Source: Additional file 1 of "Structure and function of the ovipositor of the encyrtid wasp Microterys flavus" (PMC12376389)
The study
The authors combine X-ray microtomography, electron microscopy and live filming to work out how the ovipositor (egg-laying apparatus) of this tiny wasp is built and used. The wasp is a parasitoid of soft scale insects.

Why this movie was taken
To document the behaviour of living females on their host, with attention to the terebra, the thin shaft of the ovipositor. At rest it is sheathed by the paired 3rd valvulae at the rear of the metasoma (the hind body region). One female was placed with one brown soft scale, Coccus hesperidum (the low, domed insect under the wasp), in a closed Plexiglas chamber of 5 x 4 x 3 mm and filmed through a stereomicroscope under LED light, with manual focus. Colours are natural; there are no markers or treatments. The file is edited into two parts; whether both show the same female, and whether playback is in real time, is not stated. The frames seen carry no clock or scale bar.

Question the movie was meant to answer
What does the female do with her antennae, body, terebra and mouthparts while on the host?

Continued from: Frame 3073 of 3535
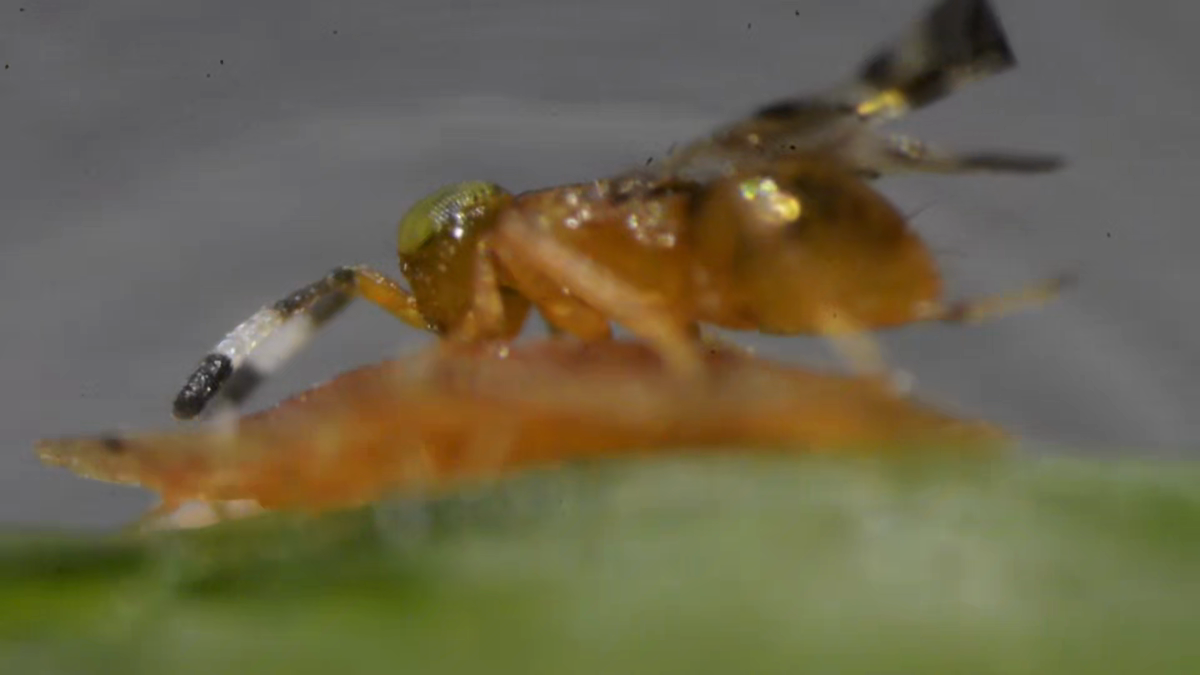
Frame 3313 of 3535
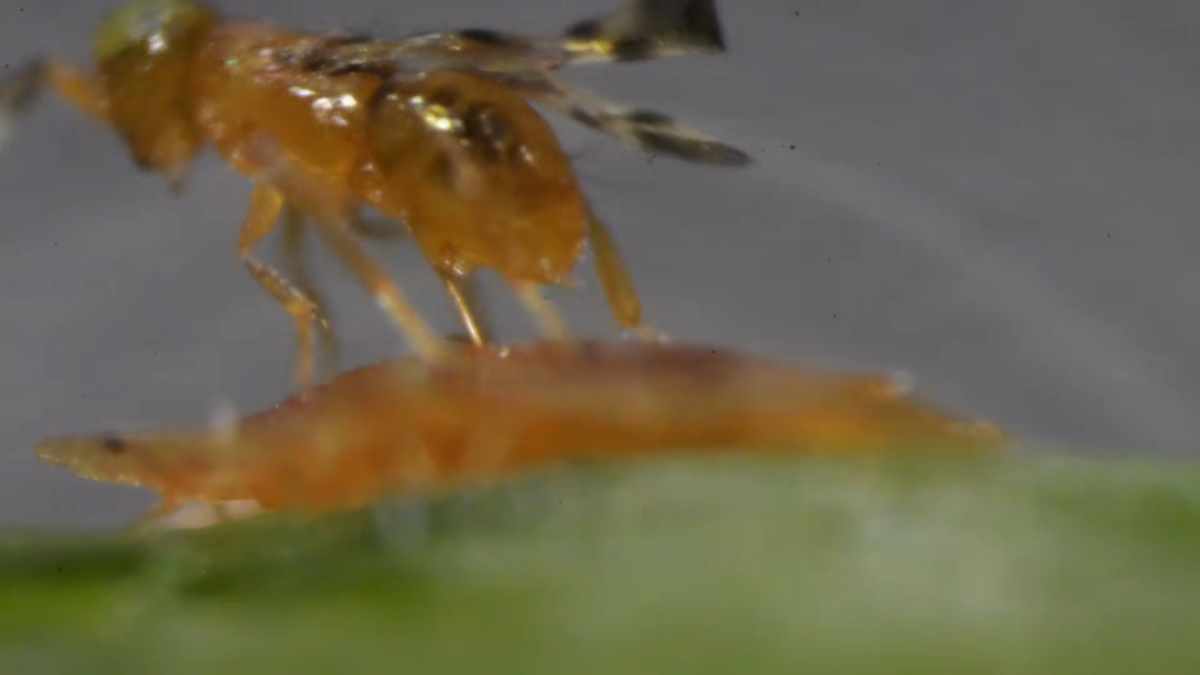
The female goes from feeding back to stabbing, so the alternation of mouth and terebra that I suggested earlier now has direct support, and the caption says that the cycle repeats. She first stays head-down with her mouthparts at the host. She then moves quickly forward, bringing her metasoma over the place where she fed, and next stands steeply with the lower end of the metasoma almost on the cuticle, probably with the terebra deeply inserted.

Her body then rises and sinks several times. The shaft shows clearly each time she stands high and is almost lost each time she sinks, while it meets the cuticle beside a small shiny spot. This is the same in-and-out working of one puncture seen before the first feed. It probably reopens the wound or disrupts tissue so that more haemolymph reaches the surface, although internal sampling or venom injection could look the same.

The spot beside the shaft suggests the same wound as before the fade. It barely changes through feeding and stabbing, so it is more likely a surface feature than a haemolymph bead. The scale keeps its raised end and shows no struggle.

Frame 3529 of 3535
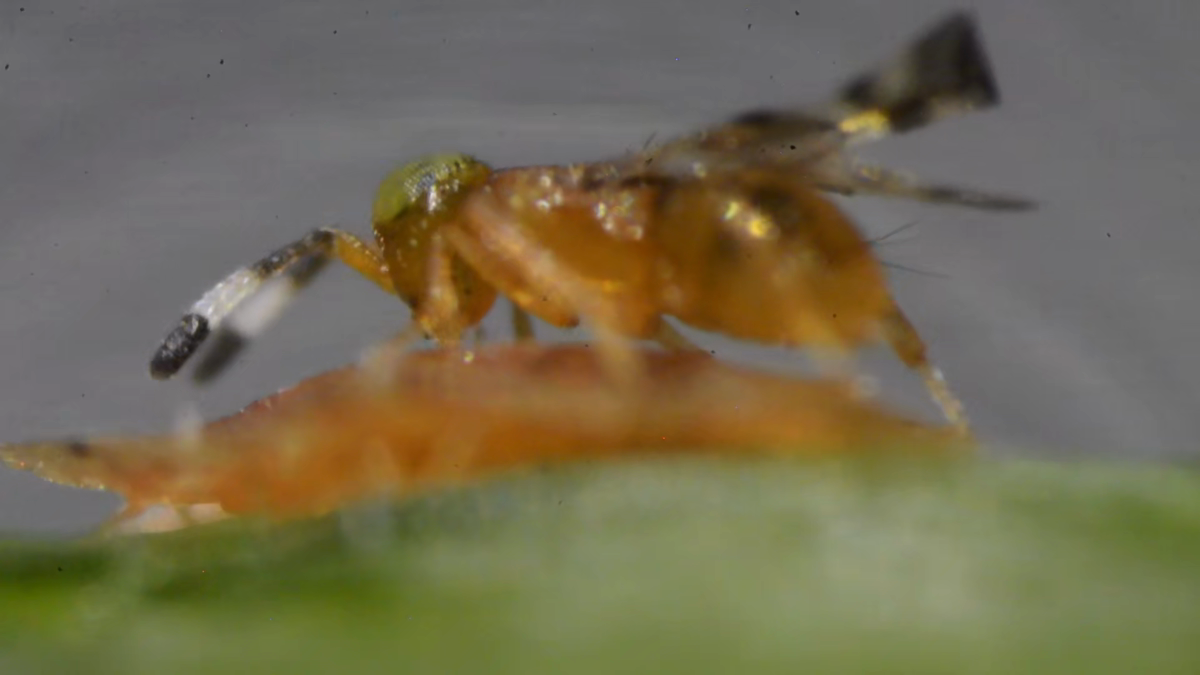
The female completes another turn of the cycle, stabbing and then feeding at the same wound. She first tips her metasoma steeply toward the host and most of the shaft disappears from view, probably in a final deep thrust. She then quickly frees the terebra, although the extraction itself is not visible, and backs up. Her antennal clubs dip to the cuticle on either side of the small shiny spot, close to where the shaft had stood, before she steps forward and lowers her head. This repeats the earlier approach, so the antennae probably help guide her mouth to the wound.

Her mouthparts settle at the puncture beside the spot and stay there, with only a slight later lift of the head, while both clubs are held forward off the host. No shaft is exposed, so the terebra has probably returned to its sheath. Reusing one hole suggests that stabbing renews haemolymph flow, but neither flow nor swallowing is visible. The scale shows no response, and whether it survives or receives an egg is not shown.

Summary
*Microterys flavus* uses one terebra to reach the host's interior, for probable egg laying and to open a wound she can feed from. Times are frame numbers, because the playback rate is not given. In Part 1, a female approaches a scale (185), walks its length with her antennal clubs low (369) and braces on its back (529). The terebra then stands between the front of the metasoma and the cuticle while its probable sheath tips stay behind (595–1017), and goes in deeply (1233).

After a cut, a female on a flatter scale probes by rising and sinking (1489) and holds still (1507–1651). After a fade she stands high with the shaft partly exposed, then withdraws and leaves (1669–1961). A slender pale projection remains fixed at the entry point, probably an egg stalk. In Part 2, a female pumps and tilts the terebra in one puncture (2149–2593), backs up and feeds there with a nodding head (2705–2825). She stabs there again (3049) and, after a fade, feeds, stabs and feeds once more (3073–3529). Terebral sensilla probably sample tissue and venom may be injected, but no egg passage, venom or haemolymph flow is visible.

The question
The movie answers it partly. It is clear on behaviour: the antennae lead during approach and examination (185–369) and mostly lift clear during drilling and feeding. The legs brace while the body rises, sinks and tilts, changing how much terebra is exposed (1233, 2149–2593, 3139–3313). The terebra works forward of its sheath (595–1017) and is later withdrawn (1961). The mouthparts go to the puncture only after the terebra is freed (2705–2825, 3529).

Function is less certain. Assessment and envenomation rest on the captions, because nothing inside the host is seen. Oviposition rests on the caption and the probable stalk (1915–1961), and fluid uptake is inferred from sustained, nodding mouth contact. Cuts prevent following one female throughout, although markings suggest one scale through Part 2.

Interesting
1. The female levers the shaft through more than 90° in one puncture between deep thrusts, then feeds, stabs and feeds there again (2149–2329, 2705–3529). Clubs touch the cuticle near it before her mouth arrives. Sweeping may widen the wound and stabbing may renew haemolymph flow. I am confident of the movements, less so of their purpose. Test: section wounds after straight and swept probing, and film dyed haemolymph.

2. Flattened scales have a raised end and visible appendages (1257–1961, 2065–3529). One keeps this posture after the wasp leaves, and its leg straightens and bends during probing captioned as envenomation (1303–1507), so it was probably not fully paralysed then. In Part 2 the end is raised from the start. It could be defence, a venom effect or normal for that stage. Test: film before attack, and compare untouched, needle-pricked and venom-injected scales.

3. A cone beneath the metasoma surrounds the shaft's base and descends almost to the cuticle during thrusts (1017–1233, 2149–2593). It may be the last sternite, guiding the slender shaft against buckling, a role the 3rd valvulae play at the start of drilling in another chalcidoid (PMC10408236). I am moderately sure of the structure; support is a guess. Test: microtomography of females frozen while drilling, with a buckling model.

